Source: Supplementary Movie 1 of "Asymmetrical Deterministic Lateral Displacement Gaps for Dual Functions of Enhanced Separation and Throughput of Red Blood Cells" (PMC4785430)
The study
The authors vary two gaps in microfluidic pillar arrays, lateral (between pillars across the flow) and downstream (between successive pillars along the flow), and test how this affects flow resistance and the sorting of beads and red blood cells.

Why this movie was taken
To compare red blood cell movement in arrays with lateral:downstream gaps of 9:9, 9:4 and 4:9 µm. The first and last frames are a single panel labelled 9 µm : 4 µm (H:V); whether other arrays appear in between is unsure. Finger-prick blood, diluted 1:10 in PBS, is drawn by a syringe pump at 0.5 µl/min. Bright field, high-speed camera, 400x, no stain or fluorescence. The circles are 9 µm pillars; channel depth is about 11 µm. No scale bar. The clock runs 00:00:00:00 to 00:00:14:00, apparently playback time; the devices were filmed at different frame rates (400–2000 fps) and synchronised for viewing.

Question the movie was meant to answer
How do red blood cells move, orient and keep or change shape as they pass pillars with these gap sizes?

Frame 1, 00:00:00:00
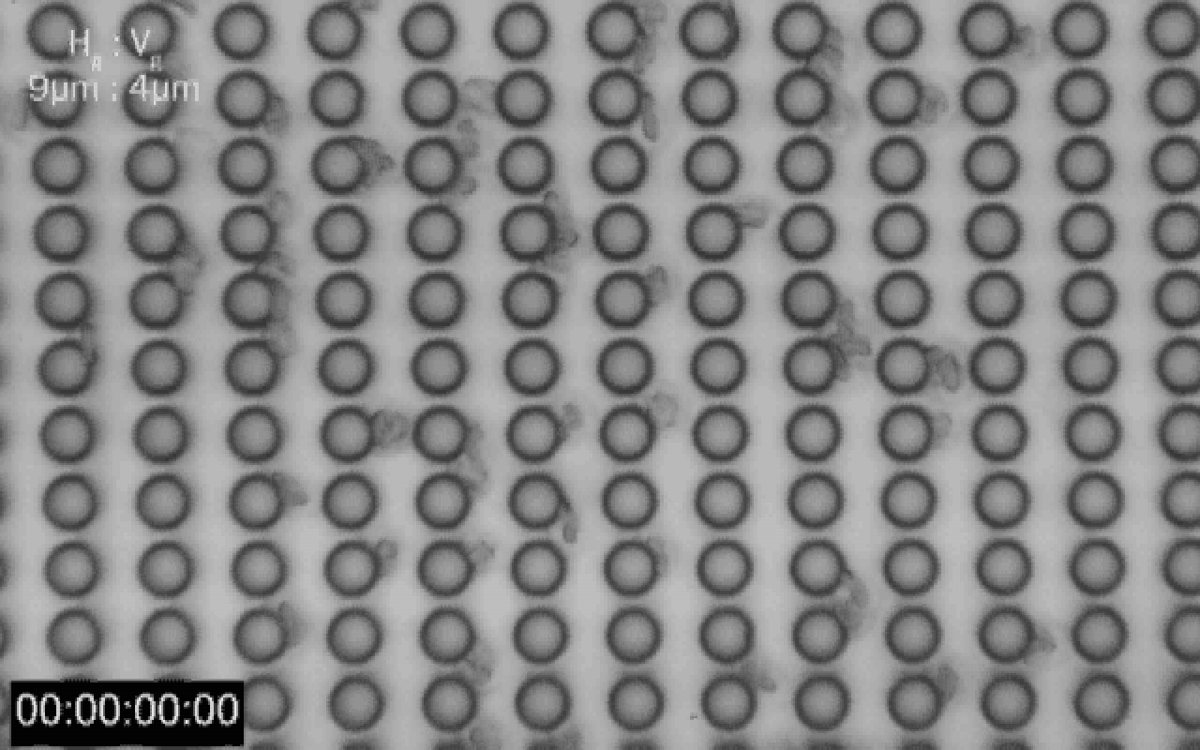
Human red blood cells are being carried through a pillar array whose rows are slightly offset, so each cell is repeatedly steered around posts. A red cell is a flexible, nucleus-free, biconcave disc, known to be about 8 µm wide and 2–2.5 µm thick. Its haemoglobin-filled interior and spectrin-supported membrane let it bend, tumble and recover, so its effective size depends on orientation and deformation. In deterministic displacement, particles above a critical size are bumped along the tilted pillar line, while smaller ones zigzag between lines. Each row here is shifted only about 0.4 µm from the last, so a zigzagging cell need slip between posts only about once in 43 rows. An empirical rule (PMC10043002) would put the critical size near 2 µm if the downstream gap did not matter, close to the 2.7 µm that discs aligned with flow effectively present in other arrays (PMC4213443).

Here the lateral gap, 9 µm, could admit a flat disc, whereas the 4 µm downstream gap would favour an edge-on or folded cell; the 11 µm depth leaves room to rotate. The diluted cells are sparse, and most sit in the lateral lanes against the same side of their pillars, the side toward which successive pillars shift, which fits bumping but cannot prove it from one frame. Some look rounded, others narrow and elongated along the lane, probably tilted or edge-on discs. Irregular, grainy profiles could be folded, crenated or overlapping cells. Motion and shape recovery cannot yet be judged.

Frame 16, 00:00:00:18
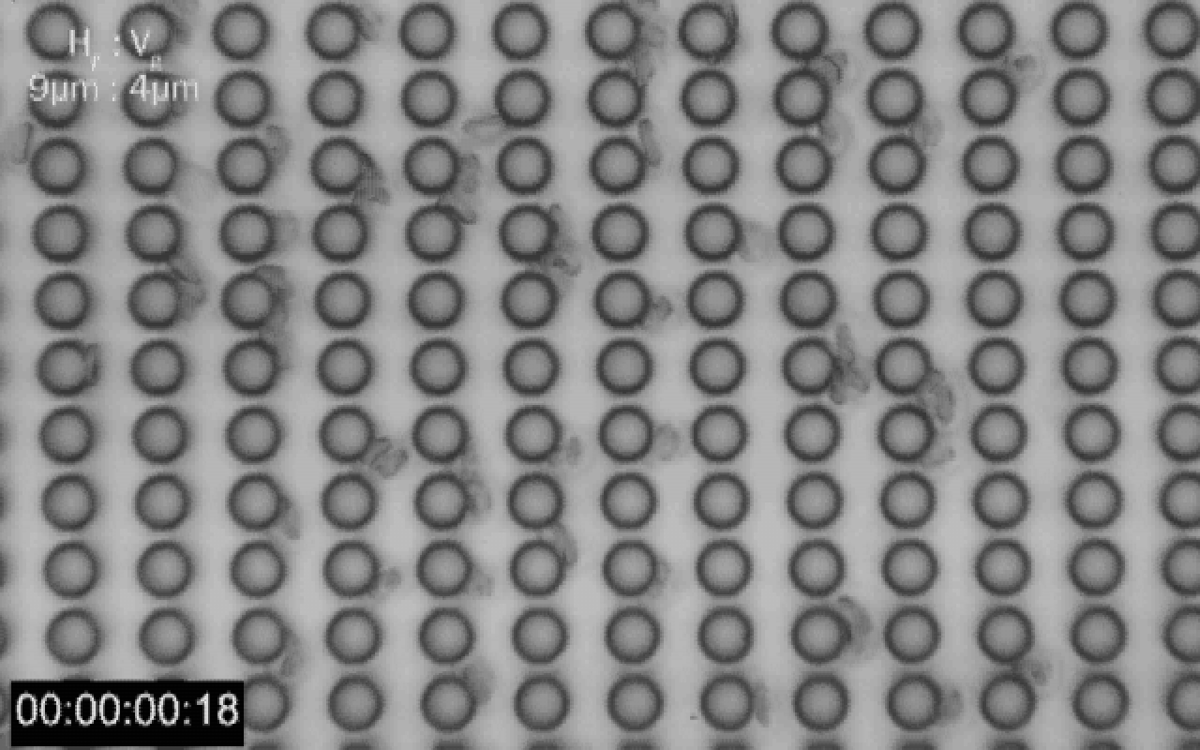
The red cells are being carried downstream along the lateral lanes, and the cells that can be followed advance roughly 5 µm, less than half the 13 µm row spacing, judging scale from the 9 µm pillars. They stay beside the same column of pillars, keeping close to the flank they hugged before. None clearly slips sideways through a 4 µm downstream gap. That still fits bumping, but less than one row of travel cannot rule out a later zigzag.

The cells are also changing profile as they pass. One cell that looked rounded in the throat of its lane shows an oblique, creased outline as it enters the wider space below. A slender cell leaves one pillar and reappears curved along the next, probably a disc seen edge-on and bending to its surface. Rotation in uneven shear and membrane folding could both produce this, and a projected view cannot separate them. Because playback is slowed, true speed cannot be read from the clock.

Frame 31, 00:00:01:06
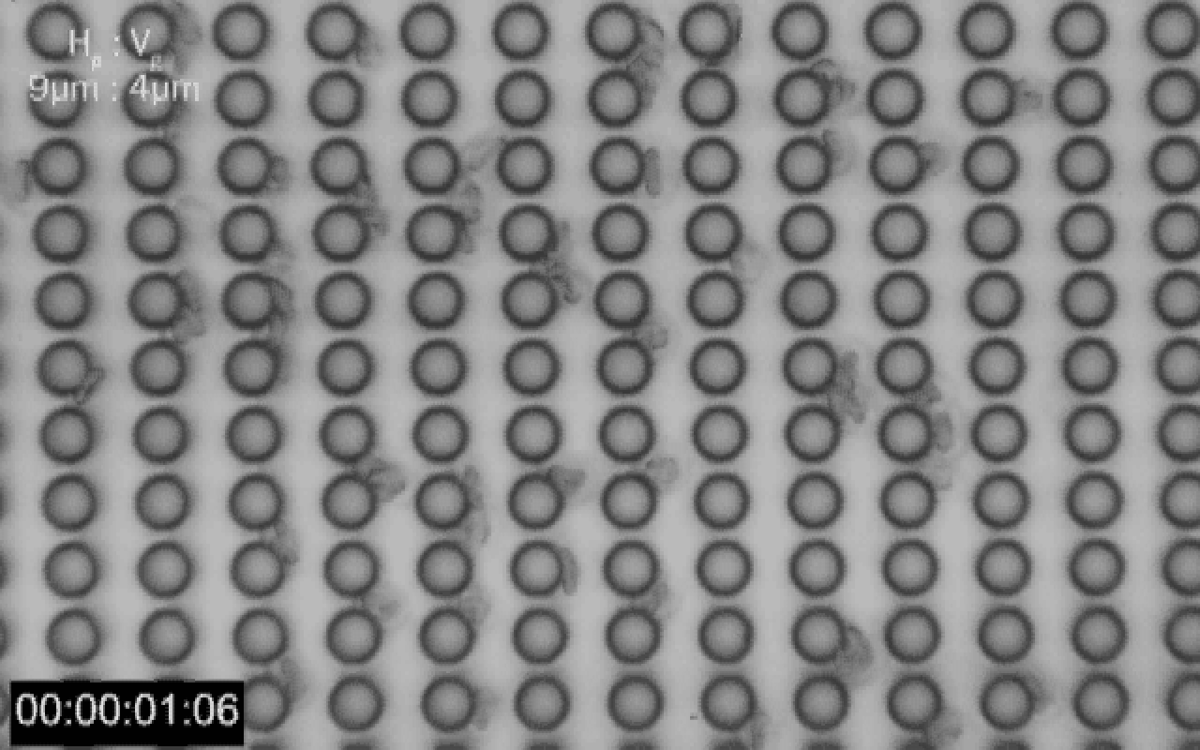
The red cells turn with the local flow as they pass each post: narrow profiles line up along the lane at the throat and tilt beside the downstream gap. The slender cell that looked curved is now straight along its pillar's flank, and a similar oblique one has also swung upright. Another at the left edge has tilted by about 40° as it moved from flank to gap, its outer, trailing end pointing upstream. Streamlines squeezed at the throat and bowing slightly toward the gap could rotate a disc this way; the straightening also fits elastic recovery of a bent membrane, though a change in viewing angle could mimic it.

Travel is steady at roughly 5–6 µm for the cells farther from the posts. Several cells move past the mouth of a 4 µm gap onto the shoulder of the next pillar, one broadening from a small rounded profile to a wedge. That fits bumping, but because even a zigzagging cell would pass most gaps, a few passes are weak evidence. Near the top, one cell behaves differently: it curls round the underside of its post with its leading edge inside a 4 µm gap. Full tumbling is not evident; overlapping cells cannot be judged individually.

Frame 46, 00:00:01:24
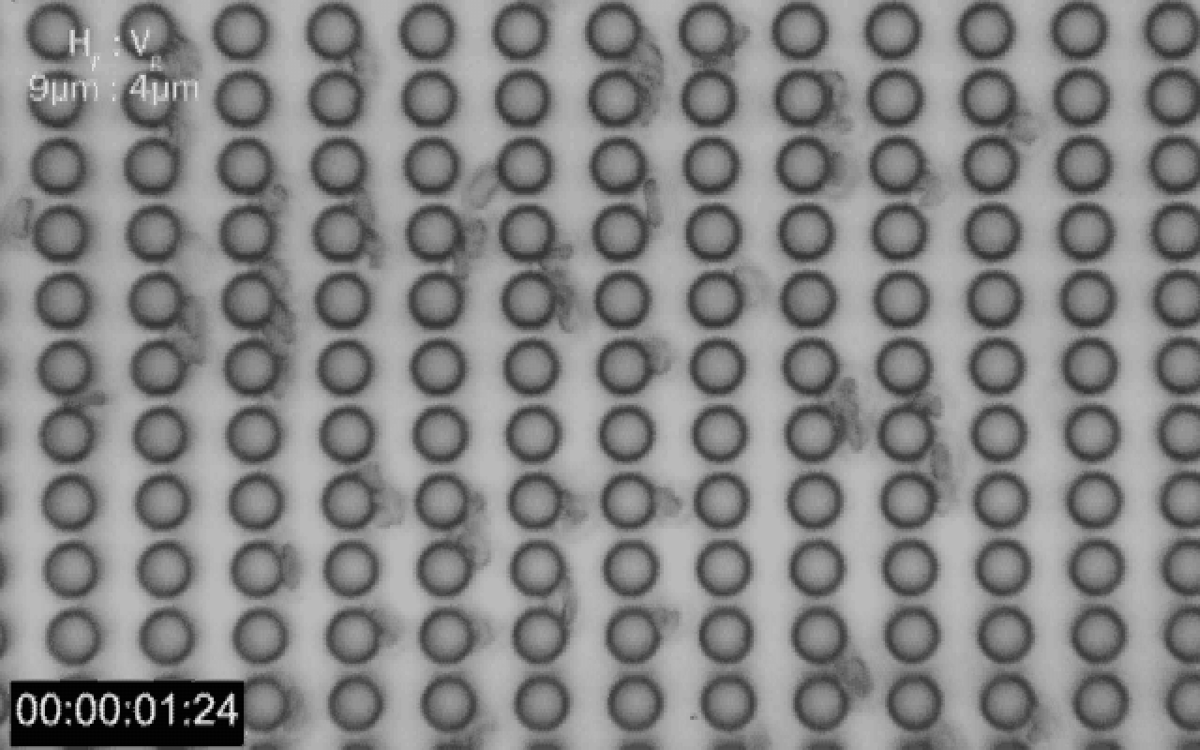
Two red cells are now testing the 4 µm downstream gaps. Near the top, the cell that curled under its post has pushed its thin leading edge past the midpoint of the gap, while a second profile lies just outside on the lane side. At the left edge, a slender cell that lay obliquely has rotated progressively until it lies crosswise, its inner end about 2 µm past the centre of the opening, and it has advanced less than its neighbours. Probably the inner end is slowed beside the post or drawn by the weak cross-flow between successive pillars, while the outer end is pulled by the lane. Its 2–2.5 µm thickness would let an edge-on disc enter. Neither cell has crossed, and both could still be swept back out.

Most other cells keep to their pillar flanks and pass their gaps, moving about 5–6 µm, so bumping still predominates. A slender cell again bends as it leaves one post and meets the next, supporting repeated shape change at each row. An oval cell nearer mid-lane keeps its outline and advances about 7 µm, consistent with faster flow and weaker shear away from the posts.

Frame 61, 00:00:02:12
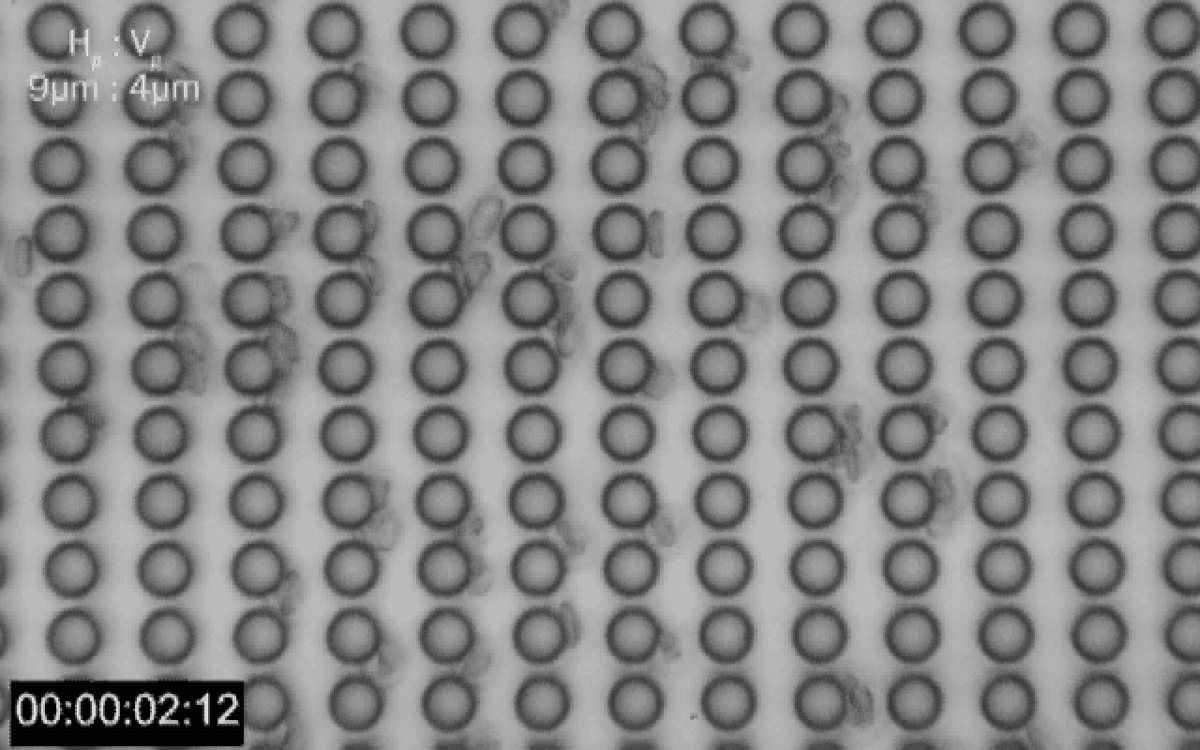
The red cell that turned crosswise at the 4 µm gap near the left edge did not slip through: it kept rotating in the same direction, its outer end swinging on from crosswise to point downstream, and now sits as a compact profile on the lane-side shoulder of the next pillar. From upright on its flank it has so far turned by roughly 115°, so the gap mouth is where it flips rather than a trap. Faster lane flow on the outer end and slower flow beside the post would drive this turn and complete the bump. It advanced only about 2–3 µm while its neighbours moved about 5 µm, so cells slow at the gap mouth.

Near the top, the cell already threaded into its gap remains there with its thin edge past the midpoint, and a second, rounded cell lies just outside it in the lane; their outcome is still open.

Elsewhere the turning cycle repeats. The slender cell bent between two posts is again straight and shorter along the next flank, and another oblique cell has also swung upright. Several small wedge-shaped cells tilt around the lower shoulders of their posts. The mid-lane oval keeps its outline and moves about 6 µm, again pointing to gentler shear there.

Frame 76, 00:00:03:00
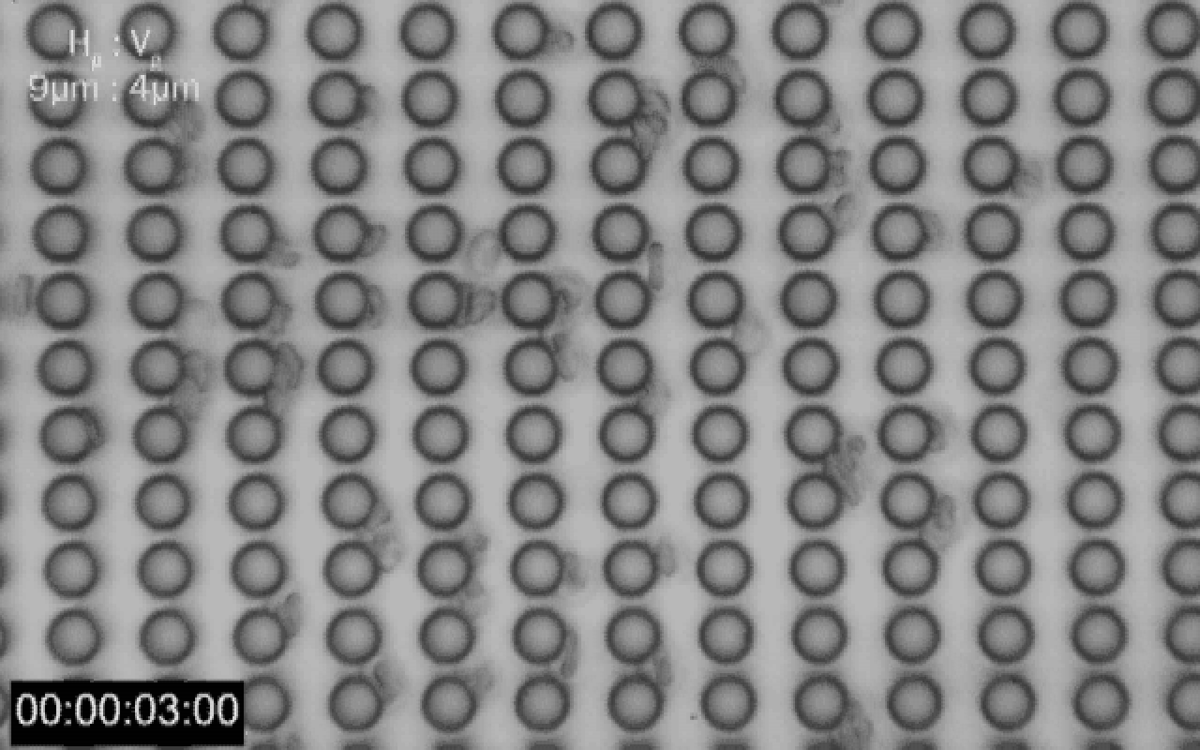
The red cells keep turning and passing their gaps without crossing, so bumping still dominates. The cell near the left edge now lies nearly along the next pillar's flank, having turned by about 160° since it lay along the previous one. It has therefore almost made an end-over-end half turn while staying in its lane, the clearest sign of tumbling so far. Near the top, the rounded cell outside the gap rolls onto the next pillar's upper shoulder, while the thin profile inside the gap still reaches past its midpoint; it remains unresolved.

A wedge-shaped profile with several dark creases moves about 5–6 µm into a throat, and its creases swing from oblique to upright. This could be one folded disc or a few discs stacked edge-on; moving together, they would behave as a larger particle.

The mid-lane oval advances about 7 µm but now looks shorter and rounder, so it does not simply keep its outline as noted earlier; rotation or elastic rounding could explain this. A slender upright cell, by contrast, stays straight from flank to gap mouth, so bending does not accompany every passage.

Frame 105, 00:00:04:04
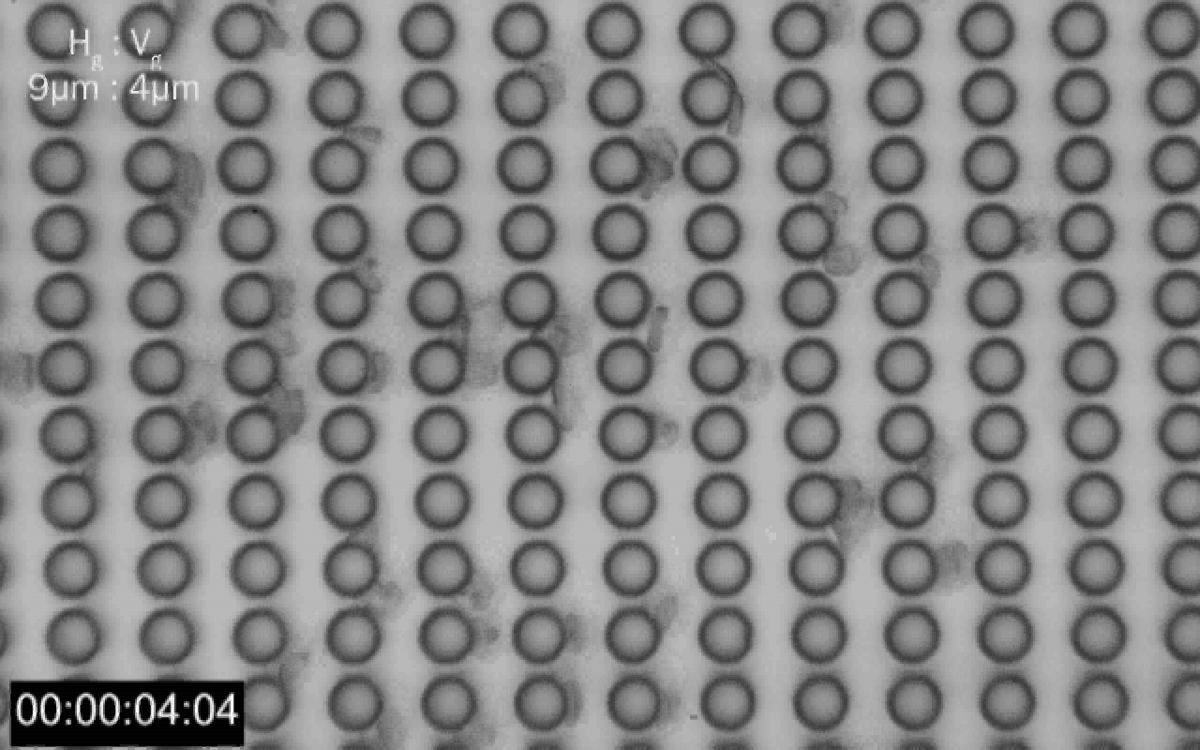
The red cells advance about 7–12 µm, up to nearly one row, and none visibly completes a crossing, so bumping still dominates. The 4 µm gaps nevertheless hold some cells. Near the top, the profile draped over the next pillar's shoulder is probably two cells: an outer one slides ahead along the flank, while an inner thin arc keeps its end in the gap. That inner end has retreated from the gap's far side toward the lane, so lane flow is probably drawing the held cell back out. Another narrow cell now lies crosswise at a gap mouth further left. Lower down, a wedge-shaped cell trails its companion with its tapered end about 2 µm past the centre of a gap, and a paler cell further right also reaches into a gap and stays there.

The creased profile from the last note has separated into a slender cell against the flank and a paler disc ahead, favouring stacked cells over one folded disc. Near mid-field, a rounded cell becomes long and narrow along its pillar by turning edge-on, stretching or both. A straight, rod-like cell travels about 12 µm with little bending, suggesting a stable edge-on orientation.

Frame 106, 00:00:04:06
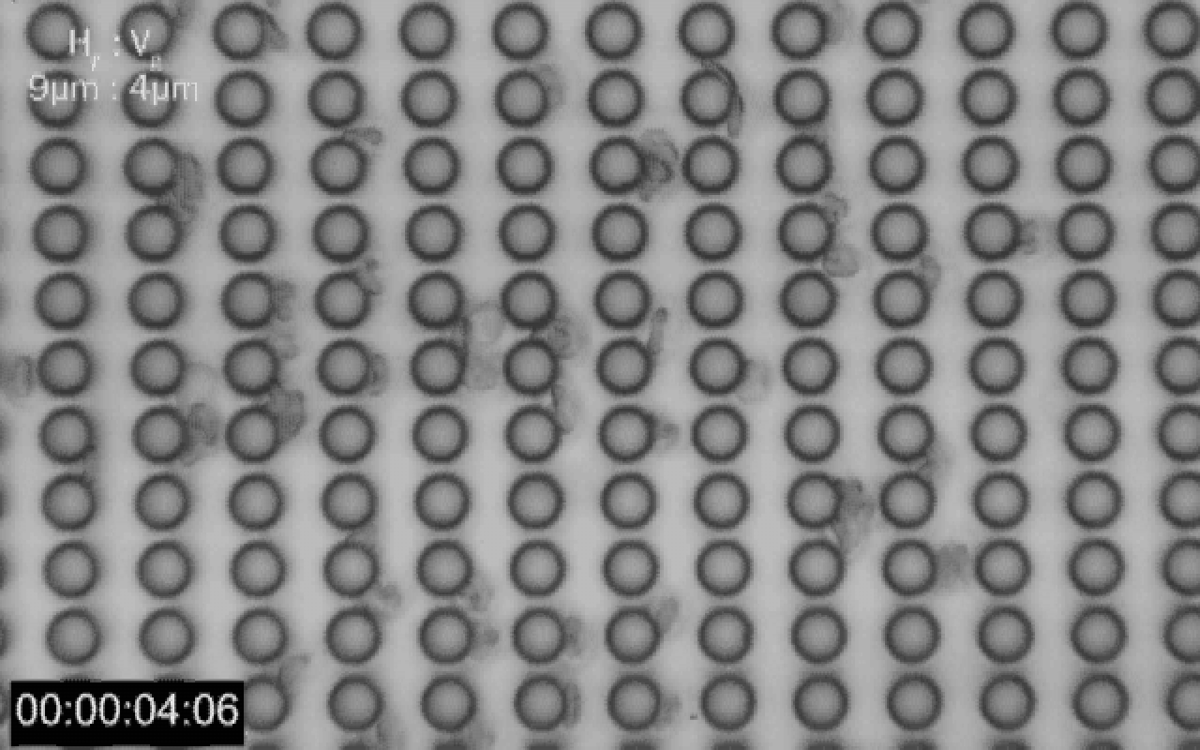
The red cells have not measurably moved: over these two clock frames their outlines keep the same positions beside the pillars, so no cell has crossed a gap, escaped one or recovered its shape. The draped cell near the top and the wedge-shaped cell lower down still point into their 4 µm gaps, but so short an interval cannot show whether they are trapped.

Detail is sharper only because the video compression has refreshed, and this alters some readings. A pale, nearly face-on disc is now clear in the lane beside the slender upright cell, with the other paler cell just downstream, so at least three cells probably share that place. This strengthens the case for overlapping cells over one folded disc. The mid-field cell earlier called long and narrow is better read as a tilted disc, a dark edge against the pillar with a broader, paler body, so its narrowing need not mean stretching. The draped cell shows several fine parallel lines, fitting folds or overlapping edge-on discs.

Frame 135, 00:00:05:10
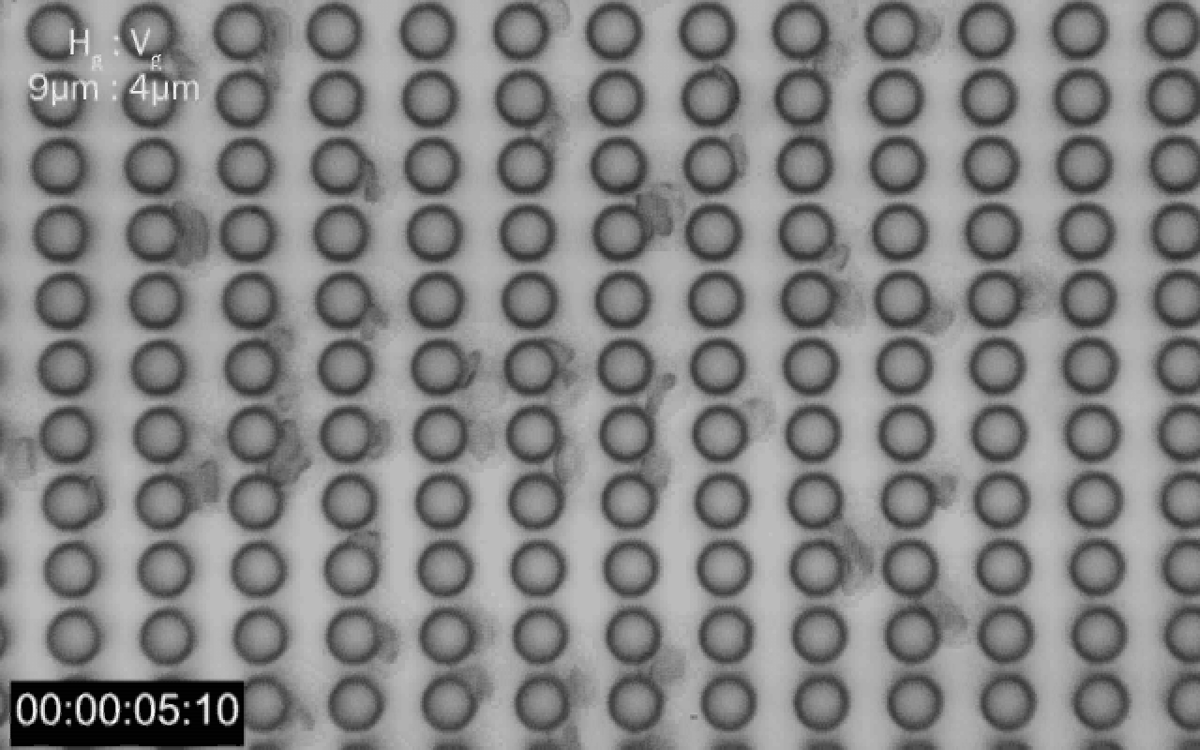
The red cells clear more of the 4 µm gap mouths on the lane side, so bumping still predominates and no crossing is visible. The narrow cell lying crosswise at a gap mouth, left of centre, rotates smoothly from crosswise to oblique to upright along the next pillar's flank, advancing about 8 µm. Lane shear on its outer end probably levered it free.

Other cells are detained. Lower down, the wedge-shaped cell barely moves while its companion travels on, its tapered end still about 2 µm past the gap's centre. Further right, the paler cell also stays in its gap mouth.

Near the top, the long draped profile separates into a short cell that moves on to the next pillar and a thin arc that remains, so it was two overlapping cells, not one stretched cell. The arc's end has now left its gap, and the cell hugs about a quarter of the post's circumference. A flat disc could touch the post only at one point, so this cell is probably bent edge-on around it.

The slender cell beside the pale discs gains only about 6 µm while those discs gain 12–13 µm, showing that flow is slower near the pillar. The rod-like cell now tilts and bends slightly at a gap, so its edge-on orientation is less stable than I suggested.

